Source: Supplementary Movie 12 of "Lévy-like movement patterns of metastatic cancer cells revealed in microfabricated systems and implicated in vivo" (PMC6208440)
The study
The authors film single cancer cells of differing metastatic potential migrating on narrow adhesive lines, analyse the statistics of their back-and-forth movements, and test how inhibiting regulators of actin and myosin affects the way they move.

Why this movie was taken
It belongs to the inhibitor experiments on MDA-MB-231 cells, a highly invasive human breast cancer line. Here the cells are treated simultaneously with blebbistatin (myosin II inhibitor; 10 µM in the text) and NSC23766 (Rac1 inhibitor; 100 µM in the text). Single panel, inverted microscope with 10x phase-contrast optics, no fluorescent marker. The pale horizontal band is a transparent, laminin- or laminin-5-coated glass track, 20 µm wide, etched in gold; the dark regions above and below are gold coated to prevent cell adhesion, so movement is essentially left or right along the track. Frames are 3 min apart according to the methods; stated length 16 h. No clock or scale bar is visible in the two frames seen; the track width can serve as scale.

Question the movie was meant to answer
How do the cell's shape and its movement along the track behave over hours when both proteins are inhibited together?

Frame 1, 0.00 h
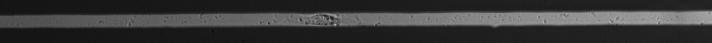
A single MDA-MB-231 breast cancer cell sits on a laminin track that confines it to one dimension, so it can extend, retract and travel only along the line. Normally, Rac1 at a leading end activates the WAVE and Arp2/3 complexes, building the branched actin that pushes a lamellipodium forward, while integrins grip the laminin. Myosin II pulls on actin to retract the rear, and it helps keep front and back distinct. In other migrating cells, Rac1 and contractility tend to oppose each other, and their balance helps set how long one end stays dominant before the cell reverses. Here NSC23766 reduces Rac1 activation and blebbistatin blocks myosin II, so the movie asks what shape and movement remain when protrusion and contraction are both weakened. Formins, residual Rac1 and Cdc42 could still drive some actin growth.

At the start the cell is attached and moderately elongated, about 50 µm long judged against the 20 µm track, and its granular body fills most of the track width. Neither end shows a clear broad lamellipodium or a long trailing tail, although a very thin, flat extension could escape detection at 10x. One frame cannot reveal polarity or motion, and drug exposure time is not given, so this need not be an untreated baseline.

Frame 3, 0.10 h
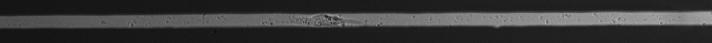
The cell is elongating at both ends while its body stays put, so it is changing shape without travelling. By 0.10 h a thin, smooth process reaches about 30 µm beyond the end that holds the darkest granules, and granular cytoplasm at the opposite end is more drawn out along the track. Most of this appears in the last 3 min.

Growth over that whole distance would need roughly 10 µm/min, fast for actin-driven protrusion. Faint texture already lay beyond that end at the start, so the process may have existed as a very flat sheet that has now narrowed or thickened enough to give phase contrast, or a small focus change may have revealed it. The opening estimate of about 50 µm may therefore have missed thin extensions.

With myosin II blocked, weak retraction could let both ends stay extended, with formins or residual Rac1 probably supplying the actin growth. Six minutes cannot establish polarity.

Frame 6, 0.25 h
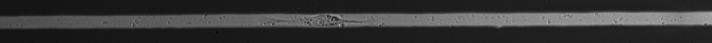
The cell is becoming a two-ended spindle: a compact body anchored in place, with a thin process along the track on each side. The change is mainly at the end away from the darkest granules. There, granular cytoplasm first stretches out, then by 0.25 h gives way to a narrow, smoother process roughly 50 µm long, while the granules gather nearer the body. Specks already lay near its tip, so new outgrowth and narrowing of an existing flat sheet are hard to separate.

The opposite process persists with no clear net lengthening over 9 min. Its sudden appearance was therefore not the start of steady growth, which favours a flat extension becoming visible.

In other cells, blocking myosin II leaves long, poorly retracted processes supported by microtubules, and low Rac1 activity limits broad lamellipodia. Both probably contribute here. With neither end winning, the body makes no net progress, though 15 min is too short to call it stalled.

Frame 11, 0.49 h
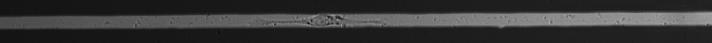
The cell keeps lengthening in both directions without choosing one, so protrusion continues while travel does not. The process beside the darkest granules gains about 20 µm, mostly between 0.25 and 0.39 h, then reaches specks already on the track, which obscure its tip. That is roughly 1.5-2 µm/min, well within the range of actin-driven extension, and it makes real outgrowth more likely here than in the earlier sudden appearance. The opposite process gains less, perhaps 10 µm. Tip to tip, the cell now spans roughly 180 µm.

Granular cytoplasm at the base of that opposite process draws back into the body by 0.44 h, leaving a thinner shaft and a compact oval body, probably around the nucleus. The darkest granules shift within the body, so organelle movement continues, while the body itself stays nearly in place.

Residual Rac1, Cdc42 or formins could drive the tips, with microtubules supporting the shafts. Low myosin II force probably leaves both ends poorly retracted, though balanced adhesion could also hold the body still.

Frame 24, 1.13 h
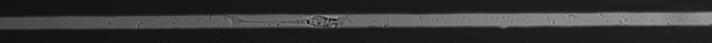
The cell has broken its two-ended symmetry: one process collapses while the other keeps growing. The process beside the darkest granules holds until about 0.59 h, then shortens to a thicker, knob-tipped stub and is absorbed by 0.94 h, at roughly 3-5 µm/min during the fastest phase. This corrects my suggestion that both ends are poorly retracted. Abrupt shortening with thickening suggests that tip adhesions let go and stored tension recoiled, perhaps helped by residual myosin II, since 10 µM blebbistatin may not block it completely.

The opposite process gains about 50 µm at a steadier 1-1.5 µm/min. Its tip, flared by 0.94 h, resembles a small growth cone, probably built by residual Rac1, Cdc42 or formin activity, with microtubules supporting the shaft.

Yet the body advances less than about 10 µm, so leading-end growth and body translocation are uncoupled; weak contractility is a likely reason. By 1.03 h a small flat veil spreads at the collapsed end, so polarity may not be settled.

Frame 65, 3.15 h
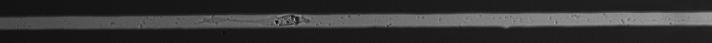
The cell now moves: its body follows the long process, so the growing end has become the front. Over two hours the body advances about 50 µm, roughly 0.4 µm/min, while the faint leading tip gains about 40 µm, nearly all of it before about 2.5 h. Body movement lagged behind protrusion in the first hour; now it keeps pace and then gains on a tip that has stopped.

The veil at the collapsed end does not take over. That end becomes a thin tail carrying the darkest granules at its base, and the body rounds into a compact oval by 2.46 h. The tail persists to 2.81 h, then shortens by about 20-25 µm by 3.15 h; small specks near its former tip may be membrane left behind.

The slow tail release fits weakened myosin II contraction. Forward traction from the leading process, residual myosin II, or microtubule motors pulling the nucleus could carry the body; phase contrast cannot separate these. Polarity has nonetheless held throughout this interval with both drugs present.

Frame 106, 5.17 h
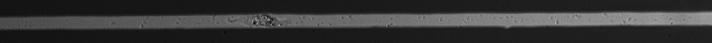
The cell loses its long leading process without reversing, so it can keep its direction after that extension is gone. The process first thins into a sharper, thicker-looking cord by 3.84 h, its tip slipping back perhaps 15 µm. It then retracts about 35 µm by 4.14 h, at roughly 2 µm/min, becomes a short stub, and is largely gone by 4.82 h. Weakening tip adhesion with elastic recoil, or residual myosin II, could drive this.

The body advances about 35 µm overall. It moves near 0.4 µm/min at first, almost pauses from 3.84 to 4.48 h while the process collapses, then resumes at a similar speed. The pause fits lost forward traction, but the recovery means my earlier idea of the long process pulling the body is not the whole explanation; a flat leading edge, barely visible in phase contrast, may be gripping the laminin.

By 5.17 h a faint, short extension appears at the same end. The darkest granules stay rearward and the short tail follows, so front-rear polarity probably outlasts any single protrusion.

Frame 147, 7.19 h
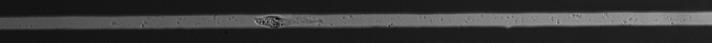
The cell reverses: its old front gives up and the former rear becomes the front, so polarity flips rather than merely pausing. After 5.17 h the body gains only a few more micrometres and stops, then from about 5.9 h it moves back the way it came, about 10-15 µm by 7.19 h at roughly 0.2 µm/min.

The short extension at the old front stays out until about 5.8 h, then retracts by roughly 20-25 µm by 6.2 h at about 1 µm/min, leaving a smooth, tapered margin that becomes the new rear. Adhesion failure with elastic recoil, or residual myosin II, could drive this. In the same half hour a faint, granular extension becomes visible beyond the former rear and grows at about 0.4-0.5 µm/min to reach 50-60 µm ahead of the body by 7.19 h. Specks on the track blur its start, so the frames do not settle whether the new front grew first or the old one failed first. Residual Rac1, Cdc42 or formins probably supply the actin.

The darkest granules, rearward during the outward run, lie toward the new front by 7.19 h: the direction of travel has reversed around them. When both Rac1 and contractility are weak, little may hold one end dominant, but this is a guess.

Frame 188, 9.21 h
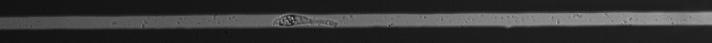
The cell keeps travelling in its new, reversed direction, first by extending its front and then by bringing the body up behind a tip that no longer advances. The leading tip gains roughly 20 µm by 7.88 h, about 0.5 µm/min, and then holds its place. Meanwhile the body advances 25-30 µm over the whole interval, near 0.2 µm/min, back toward where it began, and the gap to the tip shortens after 7.88 h.

A stationary tip with an approaching body fits a front anchored to laminin by integrins, probably with traction from residual myosin II or elastic tension along the process. Cytoplasm flowing forward could also contribute, since the base of the process becomes broader and better defined by 9.21 h.

The rear, which was the front on the outward run, keeps pace without drawing out a long tail, so rear anchorage limits travel less than it did then. It changes from a point to a blunt, faintly granular margin by 9.21 h and pauses over the last 20 min. That could be weak spreading at the back or incomplete detachment; no second reversal has begun.

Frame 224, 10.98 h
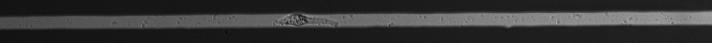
The cell has stopped travelling, and only its body, probably with the nucleus, still moves toward the new front within a footprint held at both ends. Over 1.8 h the visible leading tip and the rear margin both stay nearly in place, about 90 µm apart, while the body creeps roughly 10-15 µm toward the front, near 0.1 µm/min. As it leaves the back, a tapered, granular rear region forms behind it, and by 10.98 h the cell is again a spindle with a bulging body. The rear pause I noted at 9.21 h was therefore the start of renewed anchorage, not a brief hesitation.

Integrin adhesions probably hold both ends: low myosin II force would slow rear release, and reduced Rac1 activity would limit new protrusion. The body could be carried by microtubule motors or residual actomyosin tension, and its granules keep rearranging. Specks near the leading tip could hide a very flat edge still advancing. No growth appears beyond the rear margin, so there is no evidence of a second reversal.

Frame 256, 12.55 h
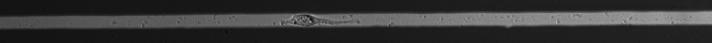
The cell restarts protrusion at the front it adopted when it reversed, after more than three hours with a nearly static leading tip, so this second direction has survived a long halt. The tip holds until about 11.5 h, then advances steadily by roughly 30-35 µm by 12.55 h, near 0.5 µm/min. As it grows, the broad granular process narrows into a thin shaft with a small, slightly flared tip, much like the growth-cone-like process of the first hours, which grew from the opposite end of the cell. Residual Rac1, Cdc42 or formins could drive the tip, with microtubules supporting the shaft; poor lateral spreading fits low Rac1 activity.

The body follows only about 12 µm, near 0.13 µm/min, while the rear point stays almost fixed, so the cell lengthens to about 120 µm. Granular cytoplasm behind the body draws in, leaving a thinner tail and a more compact oval body. Rear anchorage with weak myosin II force probably still limits travel, although specks near the tail tip could be membrane left on the track. The front anchorage I described was therefore temporary, while the lag between protrusion and translocation recurs.

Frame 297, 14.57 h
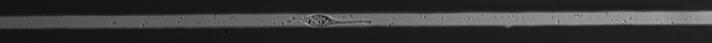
The cell keeps travelling in the reversed direction, and the body now moves while the front barely grows. The body advances roughly 20-25 µm over two hours, near 0.2 µm/min, only slightly faster than in the previous interval. The leading tip gains about 10 µm by 13.24 h, nearly holds until 14.23 h, then edges forward by perhaps 5 µm. Body movement during that hold again fits a front anchored to laminin, with the nucleus and cytoplasm drawn toward it by residual myosin II, elastic tension or microtubule motors.

The leading process sharpens into a smooth cord, as the outward-run process at the opposite end did before it collapsed near 4 h, so it may be under tension, but it does not retract here.

The rear releases incompletely. A faint granular wedge trails the body by 14.57 h, while specks stay put where the tail tip lay. These could be membrane left on the laminin or older debris, so the true rear edge is uncertain. Rear anchorage clearly does not prevent body movement, and no second reversal begins.

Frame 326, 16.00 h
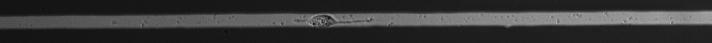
The cell has almost stalled again, still polarised toward the front it took up when it reversed. The body creeps roughly 7-8 µm in 1.4 h, near 0.1 µm/min, about half its recent pace. The leading tip gains a similar distance by 15.06 h, then holds. It may slip back a few micrometres by 16.00 h, too little to call retraction. The cord-like process thus stays extended, so its sharpening does not reliably predict collapse.

A faint thin tail still trails the oval body, so rear anchorage with weak myosin II force probably slows travel again, while limited Rac1 activity may explain the narrow, non-spreading front. Granules keep rearranging, so the cell remains active inside while barely moving.

Over 16 h, the body covers roughly 220 µm but ends only about 30 µm from its start: about 120 µm out until near 5.8 h, then about 95 µm back, in pulses of extension, body advance and pause around one sustained reversal. Without untreated cells here, I cannot assign the slowness or the turn to the inhibitors.

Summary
A cell on this track moves only if one end wins: Rac1-driven actin normally extends the front, laminin adhesions anchor it, and myosin II brings up the body and releases the rear. With both inhibited, this cell still protruded and travelled. By 0.49 h it was a two-ended spindle about 180-195 µm long. One process collapsed by 0.94 h, and the body moved toward the other, about 115 µm by 5.17 h and about 120 µm at the turn.

At about 5.8-5.9 h the cell reversed. The short extension at its front retracted by 6.2 h while a faint granular extension grew from the former rear. The body then came back about 55 µm by 10.98 h and ended at 16.00 h about 30 µm short of its start. The return was slower, with a tip that held still from about 7.9 to 11.5 h, then extended again and stayed narrow.

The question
The movie answers it clearly for this one cell, but only partly for the treatment. The cell alternates between a long, thin-ended spindle (0.49 h), a compact body with faint short extensions (5.17 h), and a bulging body with a process reaching along the track (10.98 and 16.00 h). A persistent broad lamellipodium is not evident, though a very flat one could be missed. The cell moves slowly, with pauses: about 0.35 µm/min outward, then near 0.16 µm/min back, so a path of about 220 µm leaves a net shift of about 30 µm. The authors' caption calls such cells diffusive walkers; a single reversal fits that but cannot test it.

The companion movies give one cell each for comparison. The untreated cell runs at about 2.5 µm/min and turns only at the end of its track; the cell with blebbistatin alone covers about 400 µm almost entirely one way; the cell with NSC23766 alone also turns back on itself, with broad, short ends. The sampled frames of these cells show no long thin process like the one here. One cell per condition cannot assign shape, speed or reversal to the drugs.

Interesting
First, the former rear became the front without a long rival process visible at 5.17 h. Polarity may switch through weak, flat contacts at the old rear; the frames do not settle whether the new front grew first or the old one failed first. The reversal is certain, the mechanism a guess; imaging paxillin and active Cdc42 or Rac1 during turning would test it.

Second, protrusion and body movement are separated: the process lengthened by about 50 µm by 1.13 h before the body followed, and the body crept on while the tip held, as before 10.98 h. Microtubule motors or residual actomyosin may move the nucleus. I am confident of the lag, not the cause; label nucleus and microtubules, then inhibit dynein or depolymerise microtubules.

Third, the early process collapsed at 3-5 µm/min despite blebbistatin, and the next long process retracted at 2-4 µm/min near 4 h. Adhesion failure with elastic recoil, or incomplete inhibition, could explain it. My confidence is moderate; laser-cutting processes, a blebbistatin dose series and phospho-myosin measurements would separate these.

